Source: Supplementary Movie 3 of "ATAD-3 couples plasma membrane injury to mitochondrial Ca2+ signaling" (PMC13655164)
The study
The authors wound the epidermis of living adult C. elegans, immobilised with levamisole on agarose pads, and film calcium inside the mitochondria of the epidermal cell. They compare wild-type animals with animals lacking candidate regulators of mitochondrial calcium.

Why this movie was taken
It is the wild-type reference for large-scale laser wounds; other movies show smaller wounds or mutant and RNAi animals. The epidermis expresses mito::GCaMP5 (green), a calcium sensor targeted to mitochondria that becomes brighter when mitochondrial calcium rises. The wound is made with a pulsed 355 nm UV laser at about 80% power, a setting that gives wounds about 10 µm across. Single panel, one animal, spinning-disk confocal microscope with a 100x objective. The movie appears to start before the wound. The frame interval is not stated and no clock is printed; the related measurements follow about 2 min after wounding. The scale bar is unlabelled, probably 10 µm as in the matching figure.

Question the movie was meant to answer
Does mitochondrial calcium in the wild-type epidermis change after a large laser wound, and if so when, where and for how long?

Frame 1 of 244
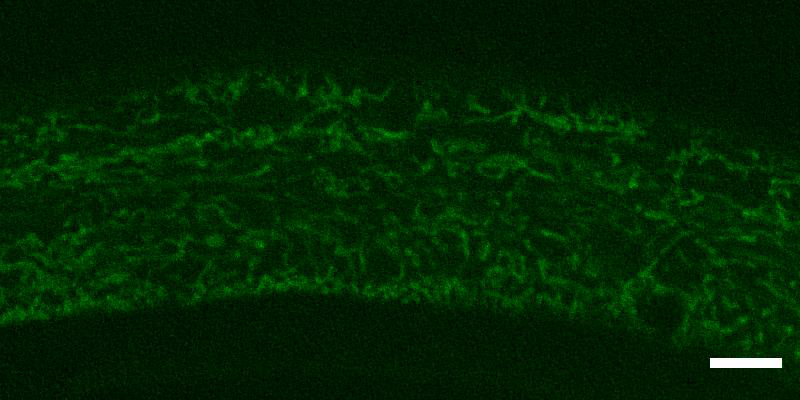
The main epidermis of adult C. elegans, hyp7, is a syncytium: one thin sheet of shared cytoplasm beneath the cuticle, so calcium or other signals can spread from an injury without crossing cell borders. Its mitochondria form the network seen here, with short, curved and branching tubules through much of the sheet and longer ones aligned with the body axis in one band, probably where the epidermis is squeezed thin over body-wall muscle. The rounded gap in the network near one body edge may be a nucleus, though nothing here labels nuclei.

From other work, wounding raises epidermal cytosolic calcium, through entry across the plasma membrane and release from internal stores. Mitochondria can take it up through the calcium uniporter MCU-1, driven by their negative-inside membrane potential, and the resulting mitochondrial ROS promote actin-based wound closure. The large laser wound will test how the matrix responds to a strong calcium load.

The epidermis appears intact and at rest: the network is continuous, with no wound gap or local flare. Mito::GCaMP5 is dim but detectable along the tubules, consistent with low matrix calcium. Modest differences between tubules probably reflect sensor amount, mitochondrial density or focal depth as much as calcium, so this frame serves as the baseline.

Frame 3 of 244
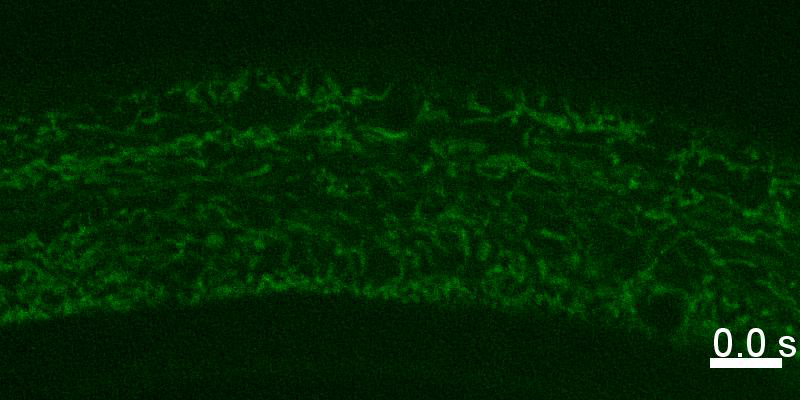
The epidermis is still at rest: mito::GCaMP5 stays dim along the same tubules, with no local flare, no spreading rise in matrix calcium and no break in the network. Individual tubules sharpen or fade slightly, including those around the rounded gap, but no more than neighbouring frames differ from each other. That probably reflects small tissue movements in and out of the focal plane rather than calcium uptake.

A clock now appears and reads 0.0 s, so time zero probably marks the laser pulse or the first frame counted from it, and the two unclocked frames serve as the pre-wound baseline. If the pulse has already been delivered, matrix calcium has not yet visibly responded. That would be unsurprising, because calcium must first build up in the cytosol near the mitochondria before the uniporter, which has low calcium affinity in other systems, carries much of it inward. This frame alone cannot distinguish that delay from a wound not yet made.

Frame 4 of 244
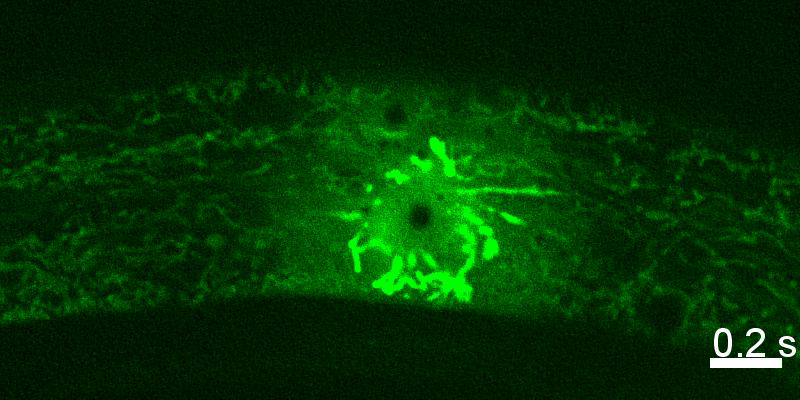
The epidermis has been wounded, and nearby mitochondria have loaded with calcium within the 0.2 s between frames. Mito::GCaMP5 flares in short tubules and clumps ringing a small dark centre, probably the laser hit, out to roughly 10 µm if the bar is 10 µm. Calcium probably floods through the breach, and perhaps from ruptured stores, high enough to drive rapid uptake, perhaps through the uniporter; laser damage to mitochondrial membranes could also let it in.

Distant mitochondria remain dim, so the strong matrix response is still local despite the shared cytoplasm. One long tubule shines well beyond the ring along the body axis, perhaps because calcium spreads through its continuous matrix.

Inside the ring, tubules give way to diffuse signal, suggesting that mitochondria burst and spilled sensor into calcium-rich cytosol. A fainter haze fills the cytoplasm out to about 20 µm and largely stops at the body edge. Glare should not stop there, and spilled protein could hardly diffuse that far in 0.2 s, so the haze probably marks calcium reaching sensor already in the cytosol, perhaps molecules not imported into mitochondria. Saturation makes the bright tubules look thicker, so swelling cannot be judged.

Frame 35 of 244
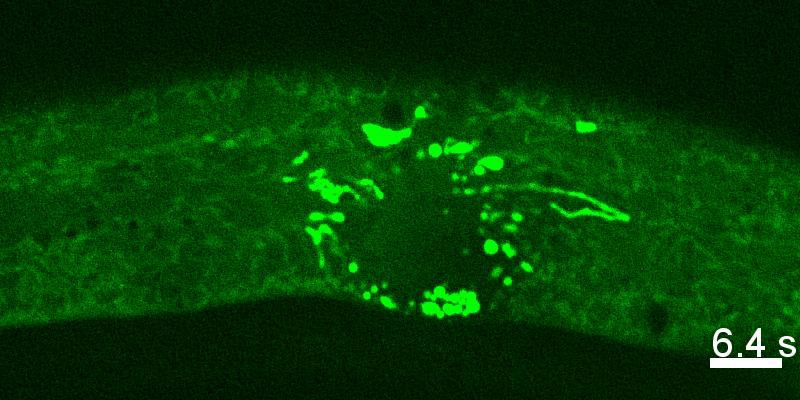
Calcium spreads through the syncytium within about 3 s, but strong matrix loading stays near the wound. Mito::GCaMP5 lights up more tubules just outside the original ring, mostly by 2.2 s with a few stragglers later, and they remain bright at 6.4 s. Dim mitochondria lie beside bright ones, so uptake is probably switch-like, depending on each mitochondrion's local calcium or membrane condition.

A diffuse signal also sweeps outward, blurring the distant network and outlining small dark vesicle-like bodies. If the bar is 10 µm, its front reaches about 28 µm by 0.8 s and 50 µm by 2–2.6 s, slowing from roughly 35 to 10–20 µm/s. That is too fast for spilled protein and is probably a cytosolic calcium wave reported by mistargeted sensor. The slowing suits calcium diffusing from the breach, though store release could help carry it. Behind the front, the cytoplasm is still bright at 6.4 s.

Loaded tubules meanwhile shorten and round into beads, and the long one breaks up at its wound-side end. Other work links wound-induced fragmentation to calcium and MIRO-1 (PMC7044169); osmotic swelling could also contribute. The wound centre loses its signal, probably as cytoplasm and sensor leak out.

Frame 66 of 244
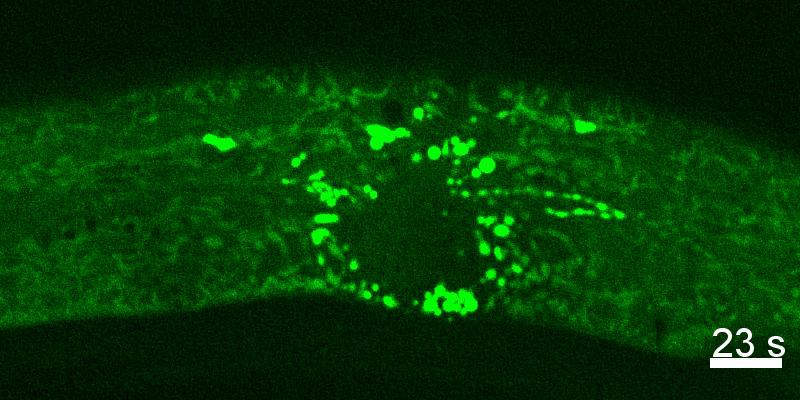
Mitochondria around the wound hold their calcium while the cytoplasm stays well above its resting signal. Between tubules, the haze keeps about 90% of its rise in the far tissue and three quarters of it 20–30 µm from the wound at 23 s; it falls further only beside the breach, where sensor may be leaking out. Cytosolic calcium has therefore probably not recovered, in line with other work in which wound-raised epidermal calcium lasts at least an hour (PMC7855202). Most mito::GCaMP5-bright mitochondria stay saturated, so influx probably still matches or exceeds efflux.

Uptake is not only immediate: a mitochondrial cluster in the axial band, roughly 30 µm from the wound if the bar is 10 µm, starts brightening around 8–10 s and stays bright. The wave had reached it within about 1 s, so a local threshold or a second calcium source explains its late rise better than distance alone.

The long loaded tubule becomes a string of beads, with beading advancing away from the wound. This could be fission, which after wounding does not need DRP-1 (PMC7044169), or pearling with thin connections intact; either way, it retains calcium. One round mitochondrion at the wound edge shrinks and dims between about 13 and 23 s, perhaps by rupture or leaving focus. The signal-poor wound area has not visibly closed.

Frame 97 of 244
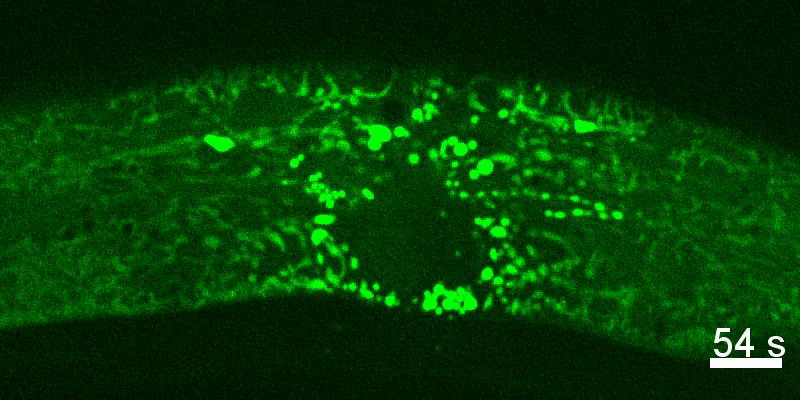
Mitochondria beyond the saturated ring enter a slower phase of calcium loading. Between 23 and 54 s, mito::GCaMP5 rises gradually to intermediate levels in tubules and short fragments out to roughly 30 µm from the wound centre if the bar is 10 µm, while the farthest network stays dim. The signal between tubules slips only a few per cent further and remains far above rest, so this rise probably reflects continued uptake from cytosol that is still rich in calcium, with slow matrix efflux. The cytoplasm far from the wound is at least as bright as that nearby, yet its mitochondria lag, so cytosolic calcium as seen here does not by itself set the gradient; calcium too high for the sensor to distinguish, or another wound-derived signal, may make nearby mitochondria load first. These graded levels weaken my earlier switch-like reading, which saturation may have exaggerated.

The ring and the late-loading axial cluster stay saturated, but two rounded mitochondria at the wound edge lose signal individually: one mostly by 33 s, another shrinking and dimming between about 44 and 54 s. Rupture or permeability transition could release their calcium and sensor, though loss of focus remains possible.

Beads along the long tubule become more distinct, favouring fission without proving it. The signal-poor area has not visibly closed.

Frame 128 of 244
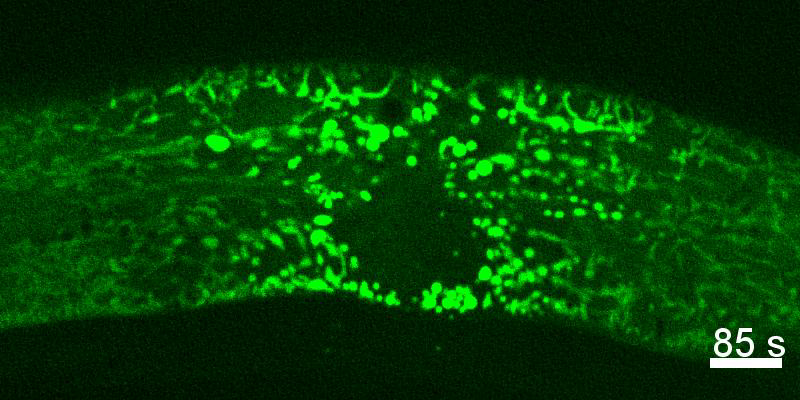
Mitochondria around the wound are still accumulating calcium, even without a second visible wave through the cytoplasm. Mito::GCaMP5 climbs steadily from 54 to 85 s in the intermediate zone, and many fragments and edge tubules now approach the brightness of the first ring, while the farthest network remains much dimmer. The signal between tubules is still raised throughout the syncytium and declines only slightly, so persistent cytosolic calcium, with matrix influx outpacing efflux, could explain this slow integration.

Some uptake is still abrupt: a mitochondrial cluster beside the saturated clump in the axial band jumps in brightness between about 59 and 64 s and stays bright. Graded and step-like loading therefore coexist, perhaps reflecting local calcium release or differences in uniporter gating.

Curved tubules along the body edge brighten yet stay elongated, so raised matrix calcium alone does not promptly fragment mitochondria; beading probably needs a stronger load or direct wound stress. The saturated ring largely holds its calcium, and the signal-poor area has not visibly closed.

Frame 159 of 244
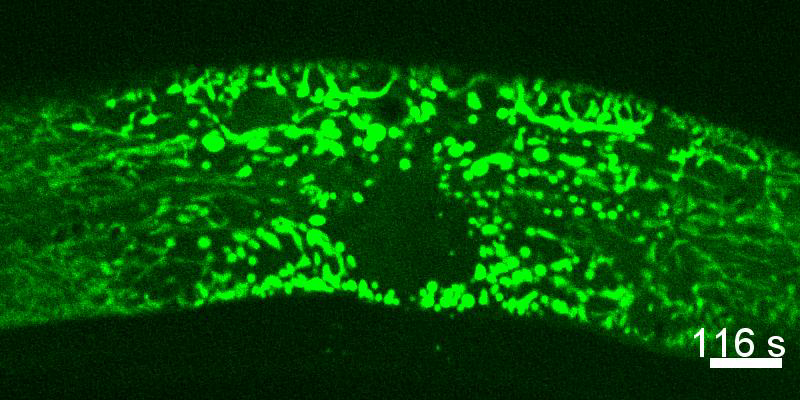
Matrix calcium is now rising in mitochondria well beyond the intermediate zone. From 85 to 111 s, mito::GCaMP5 climbs gradually in fragments, edge tubules and axial tubules, reaching roughly 40 µm from the wound if the bar is 10 µm, and the gradient toward the wound persists. The cytoplasm between them stays raised, which fits continued influx exceeding efflux.

Between 111 and 114 s the signal steps up together in tubules, cytoplasm and even the signal-poor wound area. Companion movies of two other large wounds show a similar step at the same second, so roughly 10–15% of this rise is probably a change in acquisition rather than a new calcium pulse. Mitochondria 25–45 µm away brighten by more than that and keep climbing at 116 s, so their uptake does seem to be speeding up. Because the two changes coincide, a response to the imaging itself cannot be excluded.

Many newly loaded edge and axial tubules remain elongated, strengthening the view that moderate matrix calcium does not promptly cause fragmentation. Mitochondria around the wound remain saturated, so any further uptake there is hidden, and the signal-poor area has not visibly closed.

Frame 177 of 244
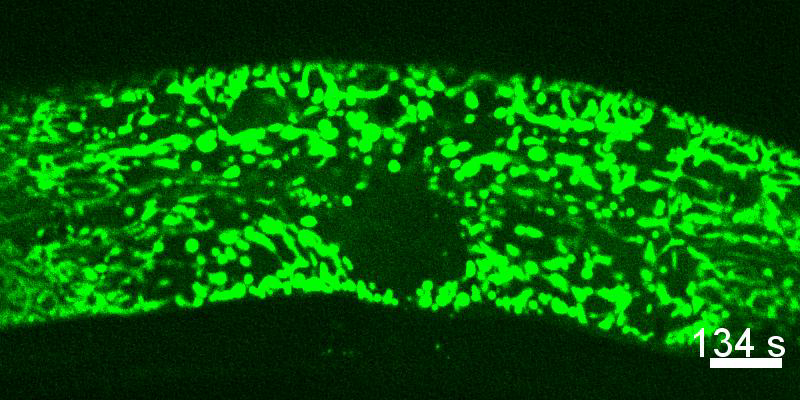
Matrix calcium loading has spread from the wound region to nearly the whole visible epidermis. Mito::GCaMP5 rises about ten times faster than before in distant mitochondria on both sides of the wound, and the steep rise travels outward: if the bar is 10 µm, mitochondria 30–35 µm away reach a high level at about 115 s and those 50–55 µm away at about 130 s, roughly 1.5 µm/s. Many at 40–50 µm now approach the brightness of the first ring. Some axial tubules and parts of the far network lag, so loading remains uneven.

This loading front moves more than ten times slower than the first cytosolic wave and crosses cytoplasm that has stayed raised since then, without a visible new wave. It probably reflects calcium entering faster than the matrix exports it, until efflux or buffering is overwhelmed; the sensor's own steep calcium response could sharpen the rise. A slowly spreading stress signal from the wound could also set the order.

About 40 µm from the wound, a thin tubule becomes a row of beads as it brightens, so fragmentation can follow loading far from direct damage. Many equally bright neighbours stay elongated, so load alone does not set shape. The tissue drifts slightly, but the wound area has not clearly closed.

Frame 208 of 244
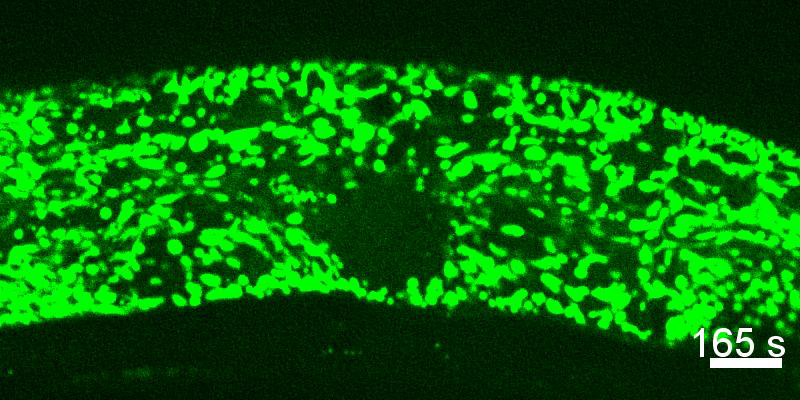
Matrix calcium loading now reaches mitochondria across almost all of the visible epidermis, so the strong wound-to-periphery gradient is largely gone. Mito::GCaMP5 rises last in the farthest networks on both sides, steeply from 134 to about 155 s; the brightest tubules there then saturate, while dimmer ones are still filling at 165 s. Saturation means the apparent plateau elsewhere cannot show that uptake has stopped, and some mid-body axial tubules remain dimmer.

The early cytoplasmic sweep reached these regions within seconds and left their cytoplasm raised without loading their mitochondria, so late filling probably reflects prolonged calcium elevation, with influx outpacing efflux, rather than that first wave alone. Stress from repeated imaging could contribute; an unwounded control would be needed to exclude it.

Some distant tubules look thicker and more beaded, although saturation exaggerates their width; others remain branched. Mitochondria around the wound stay bright, indicating no visible recovery. Both wound margins shift the same way, along with much of the tissue, so drift explains most of the movement. One margin moves about 1 µm farther than the other, however, so the signal-poor area narrows slightly, whether by contraction or by shear.

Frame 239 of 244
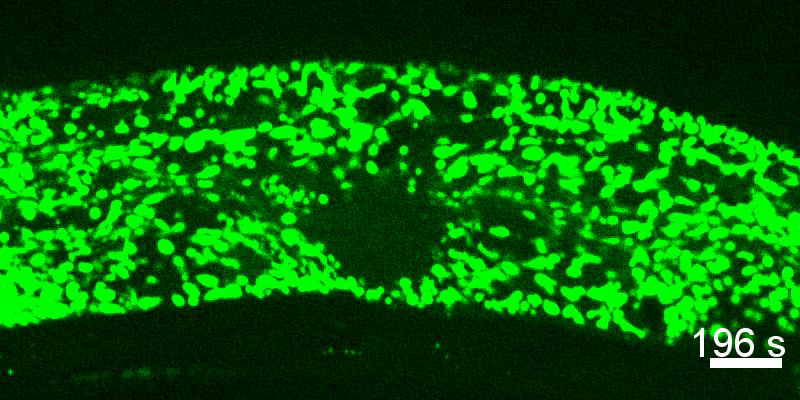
Matrix calcium remains high across nearly the whole visible epidermis, with no recovery more than three minutes after wounding. From 165 to 196 s, mito::GCaMP5 stays close to saturation near the wound and in the far networks, where the last dimmer tubules still gain a little, while a few thin axial tubules remain dimmer. Efflux has therefore not visibly restored the resting state, although saturation could hide further uptake or a partial decline. Calcium held in the matrix as phosphate complexes, as known in other cells, could slow its release.

Mitochondrial shape still changes during this plateau: some elongated tubules in one distant network gradually resolve into shorter, rounder pieces. This fits delayed fragmentation after loading, but a change of focal plane could also contribute, and many neighbours remain elongated.

The middle of the tissue shifts along the body by about 1–2 µm, if the bar is 10 µm, while parts of the body edge barely move. Both wound margins move the same way and distant tissue moves at least as much, so this is probably tissue shear or slight body movement. The signal-poor area persists and narrows only slightly further.

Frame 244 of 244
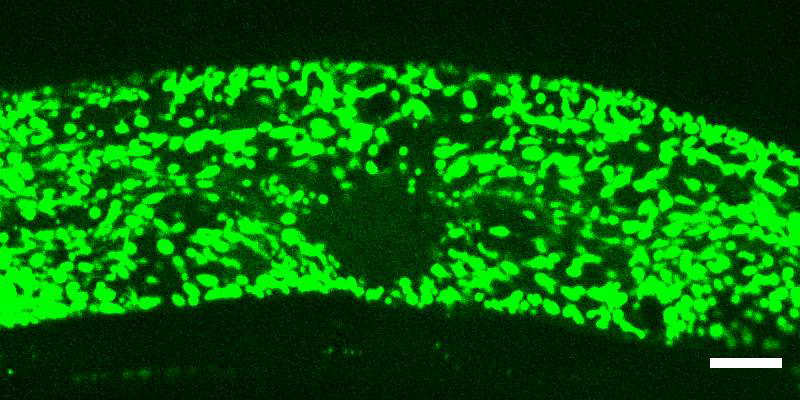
The epidermis ends the movie with its mitochondria still loaded: mito::GCaMP5 and tubule shape barely change from 196 s to the last clocked frame at 200 s or in the unclocked frame after it. Near and distant networks remain bright, with a few thin axial tubules still dimmer, so no recovery begins here, although saturation could hide a modest decline.

In this animal, then, wounding triggers fast local uptake within 0.2 s, then slow loading that steepens after about 112 s and moves outward until most of the field is filled. The cytoplasm stayed raised from the first wave until the steep phase began, so sustained influx outpacing efflux remains the likeliest explanation; this movie cannot say how far the uniporter carries it.

The signal-poor area persists at roughly 16 by 20 µm if the bar is 10 µm, wider than the expected wound but about a quarter smaller in area than in the first seconds. Tissue shear and brightening mitochondria at its margin may account for part of that shrinkage. The area probably includes surrounding cytoplasm that lost mitochondria or sensor, so my earlier remarks about non-closure apply only to this area: without a membrane or actin marker, the breach itself could have sealed unseen.

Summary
The adult epidermis is a syncytium, so injury signals can travel through shared cytoplasm, while mitochondria take up calcium that reaches them. Before wounding, mito::GCaMP5 is dim throughout the tubular network. Within 0.2 s of time zero, mitochondria ringing the wound flare. A diffuse signal, probably a cytosolic calcium wave reported by mistargeted sensor, crosses the field within about 3 s. It leaves distant mitochondria dim but does not subside to rest: at 110 s the far cytoplasm still holds about 70–90% of its rise, in line with the hour-long cytosolic elevation reported in other work (PMC7855202). Wound-edge mitochondria mostly stay bright and round into beads, although a few lose their signal individually.

Slower loading then spreads outward. Intermediate mitochondria brighten from 23 to 111 s; after about 112 s loading steepens and moves outward at roughly 1.5 µm/s, filling most distant mitochondria by about 155 s. The signal stays high until the last clocked frame at 200 s. Sustained influx outpacing efflux is the likeliest explanation; its route was not tested here. A signal-poor area persists at the wound, about a quarter smaller by the end, but membrane closure cannot be judged.

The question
In the animal filmed, yes: mitochondrial calcium rises after the large wound, in two phases. Frame 4 shows uptake within 0.2 s, confined mainly to the wound surroundings, and frame 35 shows that local pattern persisting. Frames 128, 159 and 177 show slower outward loading that steepens after about 112 s; frames 208–244 show it nearly field-wide and unrecovered at 200 s. How long it lasts stays open, and saturation hides peak size and modest declines.

Two cautions apply. First, the genotype should be confirmed. The companion movie supplied as *mcu-1* with delayed uptake loads its mitochondria outward across the field within about 6 s, whereas this one, supplied as wild type, shows a delay like that in the *emre-1* movie. An exchange of the two files is the simplest explanation, but animal-to-animal variation is possible. Second, a 10–15% signal step near 112 s occurs at the same second in all three of these movies, so it is probably an acquisition change, and the steeper loading begins with it. A small-wound wild-type movie shows no such step and no distant loading through 120 s, which argues against imaging at that pace being enough, but an unwounded control is still needed.

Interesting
First, the early sweep raises distant cytoplasm within seconds, yet the mitochondria there fill about two minutes later. Prolonged calcium elevation, reduced efflux or a weak uptake route could impose the delay. I am confident of the delay, but not its cause. Simultaneous imaging of cytosolic and matrix calcium in animals of verified genotype, with unwounded controls and *mcu-1* mutants, would test this.

Second, two axial-band clusters load abruptly, near 8–10 s and 59–64 s, beside dimmer mitochondria. Local calcium release or differing uptake thresholds could explain this. The steps look real, but their cause is a guess. Imaging ER calcium and membrane potential, with reduced ER release, would help.

Third, load and shape separate: many bright tubules stay elongated, while some distant ones bead during or after loading. Calcium may permit fragmentation without being sufficient for it. I am moderately confident, since saturation and focus affect apparent shape. Wound-induced fragmentation is known to need MIRO-1 but not DRP-1 (PMC7044169), so a calcium-insensitive matrix marker in *miro-1* mutants, with a test of matrix continuity, would help separate fission from swelling or pearling.

